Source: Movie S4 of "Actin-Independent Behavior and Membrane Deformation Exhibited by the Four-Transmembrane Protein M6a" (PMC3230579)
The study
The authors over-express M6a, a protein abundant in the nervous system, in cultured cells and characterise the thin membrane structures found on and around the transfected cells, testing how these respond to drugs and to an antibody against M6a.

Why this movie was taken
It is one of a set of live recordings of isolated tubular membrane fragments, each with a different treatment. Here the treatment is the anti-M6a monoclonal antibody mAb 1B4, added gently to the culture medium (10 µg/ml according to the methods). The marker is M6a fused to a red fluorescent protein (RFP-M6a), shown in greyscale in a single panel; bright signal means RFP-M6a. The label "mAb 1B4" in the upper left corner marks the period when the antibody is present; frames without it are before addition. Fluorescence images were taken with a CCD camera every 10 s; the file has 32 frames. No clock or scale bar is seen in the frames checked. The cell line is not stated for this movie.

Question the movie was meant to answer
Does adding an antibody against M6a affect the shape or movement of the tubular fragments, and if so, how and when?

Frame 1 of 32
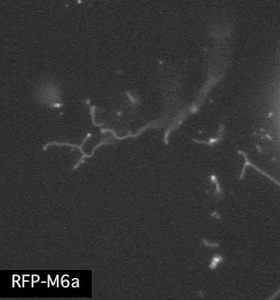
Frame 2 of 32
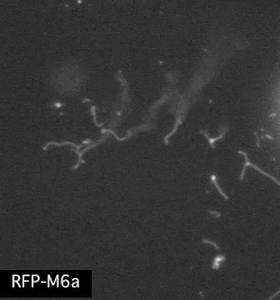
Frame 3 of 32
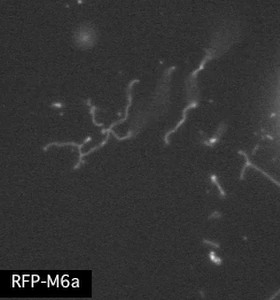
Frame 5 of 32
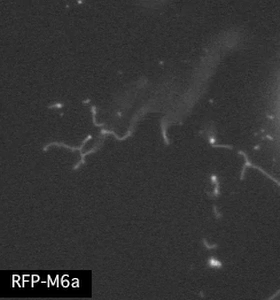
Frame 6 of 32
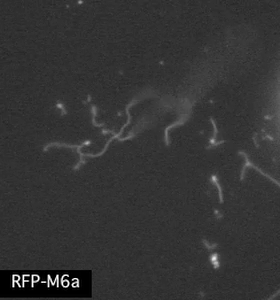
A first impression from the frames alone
The antibody-period bead on the long tubule probably grows from a spot that was already there. Before antibody, the long tubule repeatedly shows a small bright point (frames 1, 3, 11, 13, 14, and the end of the sharp stretch in frame 9). The notes treated it as a passing bend or a strand seen end-on. Measured roughly along the strand from the fixed end, the point lies at nearly the same distance each time, and the persistent bead from frame 19 onward lies at a similar or only slightly shorter distance. An end-on or focus effect should wander along the strand as it swings. A recurring material position suggests a built-in node, such as a branch stub, a varicosity or an M6a-rich patch, that mAb 1B4 then amplifies. Antibody-induced M6a gathering would then be seeded by existing heterogeneity instead of starting at random. Frame 10 is a weak point: a sharp bend is visible there but no clear spot at that distance.

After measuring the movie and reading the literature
Antibody bead may grow at an existing node
In 6 of 17 frames before antibody, one waving membrane tube shows a bright point at nearly the same distance along it, and an antibody-induced bead of M6a protein later appears about where that point should lie once the tube's shortening is allowed for, although that they are the same site is inferred from this single tube.

The test that would settle this, three-dimensional tracing, cannot be done on a single-plane movie, and no other movie can repeat it. What follows is one tubule.

M6a-rich tubules wave freely until an antibody against M6a is added; then they shorten, stop and become beaded. Does the bead on the long tubule form at a place that was already different?

Before antibody, a bright point lies 43-47.5 px from the fixed end in 6 of 17 frames, with 2-2.9 times the shaft signal. A path-independent scan finds strong points at 38-49 px in the same six frames, none at 14-37 or 50-77 px, and more beyond 78 px. But five of the six lie at a bend or at the end of the sharp part, and frames 10 and 17 show no excess there. A kink seen partly end-on remains possible.

The bead lies 18% closer, at about 37.5 px, so 'the same distance' is wrong as written. However, two of two measurable neighbours shorten to 0.80 and 0.86 between frames 18 and 19; the bead's shift is 0.82. Frame 18 shows only a weak shoulder at the old distance and no compact bead. The match is suggestive, not proof.

Do existing nodes gather M6a elsewhere in the field? Of four branch nodes already visible, three brighten and one dims. Only one is clean: a static Y whose node/arm ratio goes from about 2 to 3.3-3.9 with its arms unchanged. The other two may have absorbed side arms. Against a general rule, the largest aggregate forms by collapse of a free tubule, and two ordinary ends stay flat.

The source paper reports that the antibody makes tubules shrink and consolidate and, separately, that branch points are often swollen. Figs 2, 4 and 8 were opened and do not connect the two. In retraction fibres, tension-driven bulges prefer three-way junctions, and a tetraspanin is recruited to swellings already present. What would be new is only the antibody and M6a version of this, from one clean node and one inferred site.

Verdict: the recurrent spot is real; that it marks a material site is likely (0.65, inferred); that the bead grew from it is slightly less than even (0.45). Stored M6a there, and the mechanism, are untested. Bead brightness is saturated, and no control antibody or medium-only addition exists.

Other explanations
1. Bend or steep segment at a soft hinge or natural bending wavelength, no stored M6a, bead at another place (about 0.25). For: 5 of 6 spots lie at a bend or at the end of the sharp part; no excess in frames 10 and 17. Against: sharp stretches also end nearer and farther without strong spots; shortening matches. Cannot be excluded without z-stacks.
2. New site, pearling or capture as the tubule is pulled taut between its anchor and the fragment base at (213,178) (about 0.25). For: no compact bead in frame 18, abrupt appearance in 19, straight by 21. Against: the predicted position; the shoulder in 18.
3. Crossing with the neighbouring tubule (about 0.05). For: its haze overlaps in frames 1 and 11. Against: no overlap at the spot in 3, 9, 13.
4. Debris or dish attachment: bead site empty before antibody. Rejected as debris; a new attachment at the bead is not excluded.
5. Focus change creates the bead: rejected, as it persists and grows after refocus.

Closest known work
Nearest: PMC11900186 (opened, passages): osmotic tension makes bulges on retraction fibres in tens of seconds, more than 80% at three-way junctions, including irregular ones with a hardly recognisable arm. Same: existing nodes are favoured. Differs: tension, no antibody or M6a, many events.
PMC9950420 (opened, passages): small swellings precede recruitment of the four-transmembrane TSPAN4. Same: swelling first, protein later. Differs: no antibody; native migrasomes.
PMC3230579 (opened, passages): same movie; shrinkage, consolidation and swollen branch points, no seeding.
PMC10397319 (search abstract only): migrasomes at ends or branch points.
Left as new: only that an antibody against M6a may condense it at an existing node, from 1 clean branch node plus 1 inferred tubule site.

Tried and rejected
Bead-site debris: none. Static dots near (182,122) and (212,101) contaminate traces at about 24 and 60 px; masked in a check. S2/S3 node control: failed. Frame 18 spot at 100 px as a second tracked node: its predicted frame 19 place (about 82 px) is hidden by a fragment. Nodes (213,178) and (212,141), 2227 to 2616 and 2135 to 2638, were not counted: one is overlain by the long tubule, the other has a folding arm. S7: too coarse.

